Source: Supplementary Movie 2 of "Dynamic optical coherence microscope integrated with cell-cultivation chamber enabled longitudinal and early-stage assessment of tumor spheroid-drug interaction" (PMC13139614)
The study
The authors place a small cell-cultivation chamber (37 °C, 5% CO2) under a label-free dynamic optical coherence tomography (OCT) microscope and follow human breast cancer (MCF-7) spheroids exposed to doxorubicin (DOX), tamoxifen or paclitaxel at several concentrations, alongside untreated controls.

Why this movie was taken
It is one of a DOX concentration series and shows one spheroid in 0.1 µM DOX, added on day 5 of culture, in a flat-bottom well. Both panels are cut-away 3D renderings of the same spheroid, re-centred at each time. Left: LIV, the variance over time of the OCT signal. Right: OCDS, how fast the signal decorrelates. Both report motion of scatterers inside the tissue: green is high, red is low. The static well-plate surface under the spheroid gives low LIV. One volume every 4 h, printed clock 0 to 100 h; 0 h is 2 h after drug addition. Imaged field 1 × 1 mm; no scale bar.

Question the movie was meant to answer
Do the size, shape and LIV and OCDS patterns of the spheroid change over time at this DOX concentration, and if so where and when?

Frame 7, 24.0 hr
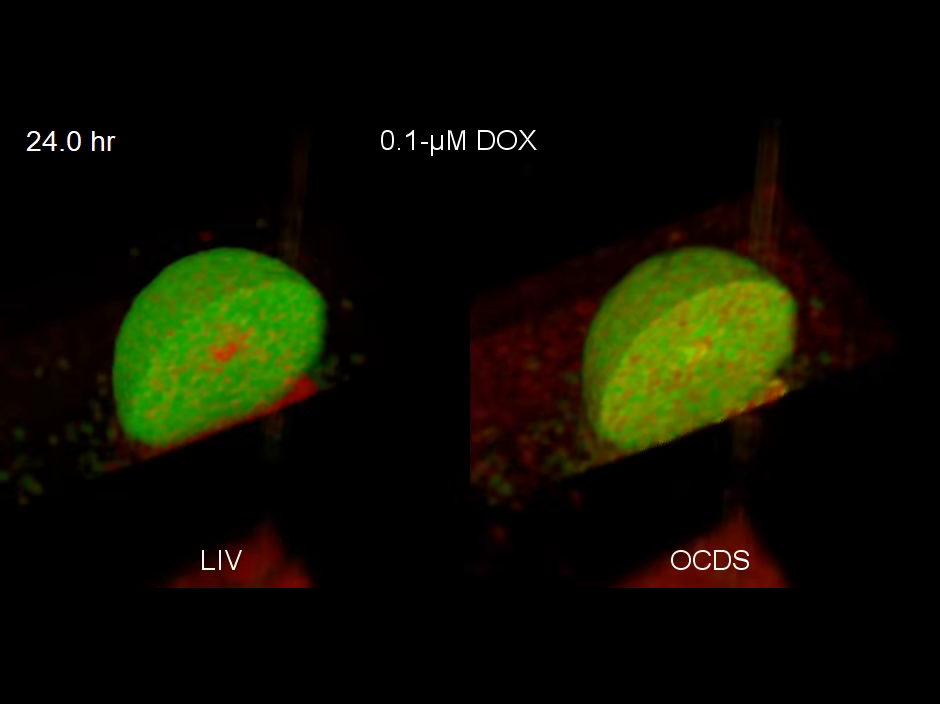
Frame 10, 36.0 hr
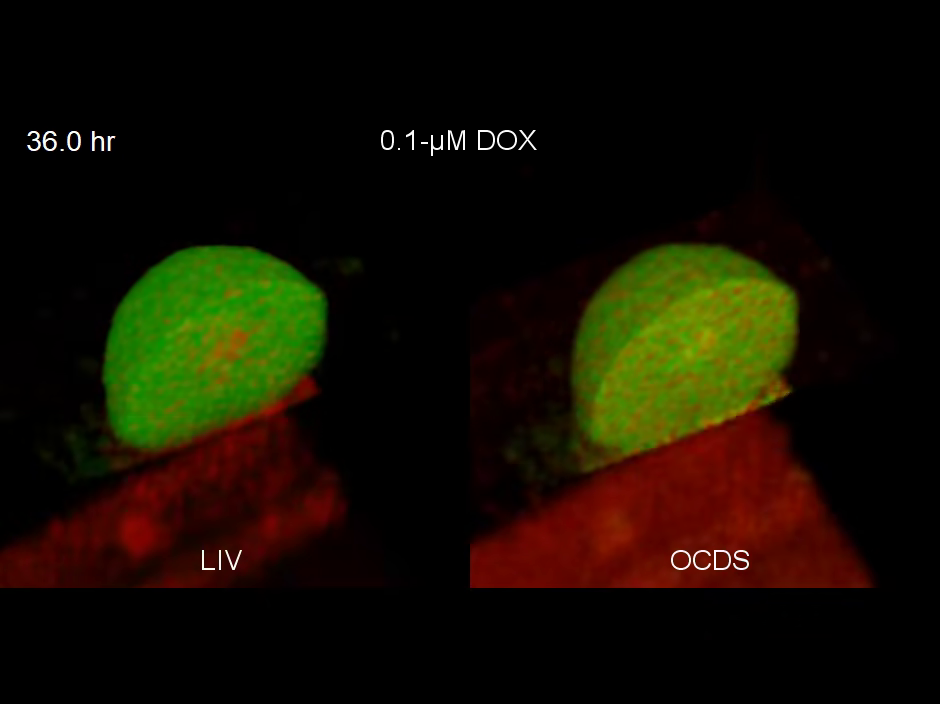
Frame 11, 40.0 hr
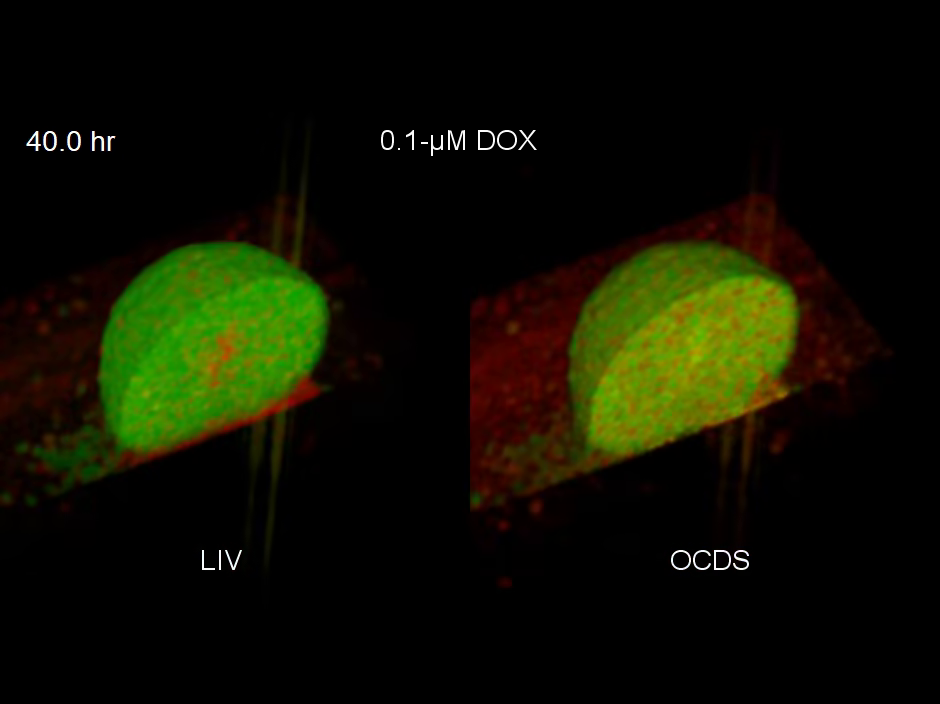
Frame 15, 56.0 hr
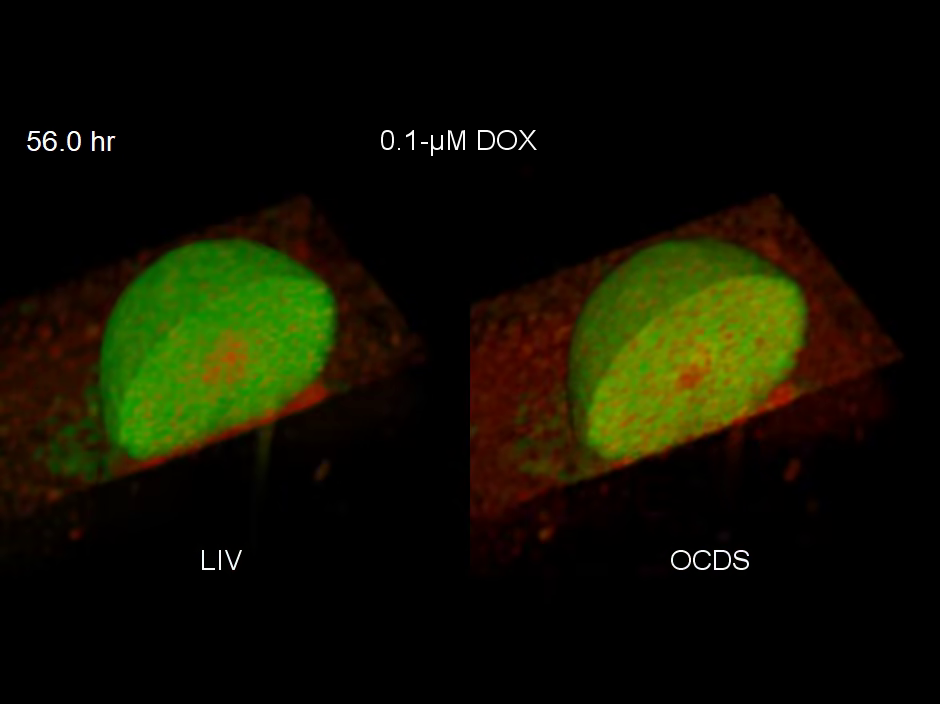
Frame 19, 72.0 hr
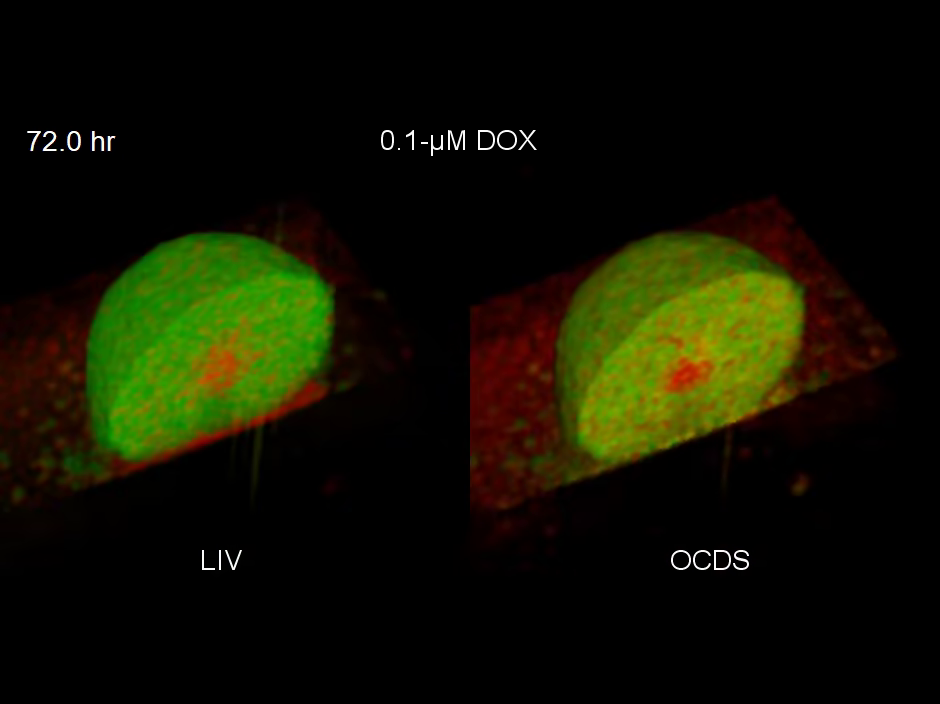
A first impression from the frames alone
The centre may hold two zones: an intermediate-OCDS patch at the old core site and a separate slow core beside it. Seen: from 24 h a smoother patch of intermediate-to-fast OCDS, distinct from the surrounding mottle, recurs near the centre (24, 32, 36, 44 and 48 h). From 52 h the slow core forms on its plateward side, and traces of the patch remain above the core at 56, 64, 72 and 80 h. The LIV centre stays weak and broad across the area. Inference: the first core may have turned into a zone of weak but quick motion, such as liquefied or autophagic debris, swollen cells or reactivated cells, while a neighbouring group became quiescent or died later. The second core would then be a new population, not the first one returning. The notes describe the intermediate patch at 24 h but do not follow it as a lasting neighbour of the new core.

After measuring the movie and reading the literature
Tumour spheroid core returned beside its old site
In one low-dose doxorubicin tumour spheroid, the core lost one of its two low-motion signatures for about a day; the signature came back first at a spot nearer the plate and later covered the old place too, so two zones were present only for a while.

Limits first: this is 1 spheroid seen as compressed renderings. Tissue registration, stains and the replicate volumes were not available, and the two sites were chosen from the same data.

At the start the centre is low in both motion measures. I scaled every frame to the spheroid outline and compared small disks with 171 disks elsewhere on the cut face. At the old core site LIV is low in 26 of 26 frames. OCDS there is at background in 5 of 7 frames between 24 and 48 h; it is below background at 28 and 48 h. A low-OCDS core then appears plateward. Within the same frames its centre lies 10-11 grid pixels, roughly 30 um in projection, from the low-LIV centre at 48-56 h, and 4-5 pixels at 44 h and 60-68 h. The control's offsets from 24 h are -6 to +2. So two zones exist at about 48-64 h.

The rest of the description does not hold. The patch is not faster than ordinary tissue, is not measurably smoother, and does not last: the old site is low in OCDS in 9 of 9 frames from 68 h. A two-cluster test does not discriminate, since it also favours two in the control.

The simplest account is one low-LIV core whose low OCDS is lost and regained, first on its plateward side. That LIV fell first at the new site rests on two frames, and LIV had been as low there at 0 and 12 h. The later merging may be drift or growth on the grid. The first core sits higher than in the control and 1-uM spheroids (y 81 against 94 and 91) and the later one moves towards their position (90). A new diffusion-set site after transfer to a flat well is possible but untested.

Low LIV with background OCDS is clear at 1 uM (12 of 16 frames) and weak in the control (1 of 10). Displacement is seen in 0 of 1 other testable movie, and a second 0.1-uM spheroid in Fig. S5 shows no obvious offset.

Colour names also mislead: the same group found a low-OCDS_l MCF-7 core that decorrelated before the first lag, so 'slow' and 'quick', and with them liquefaction, autophagy or reactivation, are not established.

The source paper states OCDS loss before LIV loss and recurrence for 10 uM DOX, and Fig. 3 shows the 0.1-uM core going and returning without comment. Only the off-centre restart was not found in what I read there or in three related papers.

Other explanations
1. Two distinct populations, an old core turned liquefied, autophagic, swollen or reactivated and a new dying group (about 15%). For: two OCDS states side by side in one low-LIV zone at 48-64 h. Against: OCDS only reaches background, LIV stays low, the old site is low in OCDS again later, and the low-LIV zone is continuous. No stain, so it is not excluded.

2. OCDS_l is not a monotonic speed scale (a qualifier that can hold with any account). PMC10505213 reports a low-OCDS_l MCF-7 core whose autocorrelation had already decayed at the first 204.8-ms lag, with fast OCDS_e. 'Slow core' and 'quick patch' therefore do not follow from colour. Whether this applies to this spheroid is untested.

3. Cut plane or re-centring shift (about 15%). For: each volume is re-centred by segmentation; a small core could leave the plane. Against: the low-LIV centre stays in view in 26 of 26 frames in the same plane; en face Fig. S1 lacks a low-OCDS core at 20 h and nearly lacks it at 40 h.

4. Display mottle or compression (about 5%; higher for the bright patch itself). Against, for the new core: z -9 to -15 in 13 of 13 frames from 52 to 100 h; the 0-h core and control core show that the measure finds visible cases.

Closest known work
Nearest: PMC13139614 (source, opened): core loss and recurrence with OCDS lost before LIV, in 10 uM DOX and TAM. What is left as new is only the off-centre restart within a persisting low-LIV zone at 0.1 uM, in 1 spheroid. 
PMC10858208 (opened, passages): MCF-7 with DOX, cores and domains seen in OCDS but not LIV, and a 1-uM low-OCDS core gone by day 6; different spheroids at three time points, no tracking. 
PMC10505213 (opened, passages): LIV/OCDS_l mismatch in spheroid cores, explained by decay faster than the sampling; opposite mismatch (high LIV, low OCDS in HT-29), no displacement. 
PMC8606131 (opened, passages): low LIV/OCDS core matched to dead-cell stain; notes that a spheroid in liquid may float or rotate. 
Not opened, abstracts only: PMC13660629, PMC11934154, PMC12486019.

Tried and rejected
Two-component mixture of LIV against OCDS: favours two in the control as well, not diagnostic. Local smoothness: not unusual. Brightness as OCT intensity: the panels disagree. Bright-patch tracking: too weak in most 20-48 h bins. My earlier statements that control offsets were at most 5 px and that the 1 uM spheroid tested displacement were wrong and are corrected here. The per-frame offset listing for 1 uM was cut off in the output and not used.

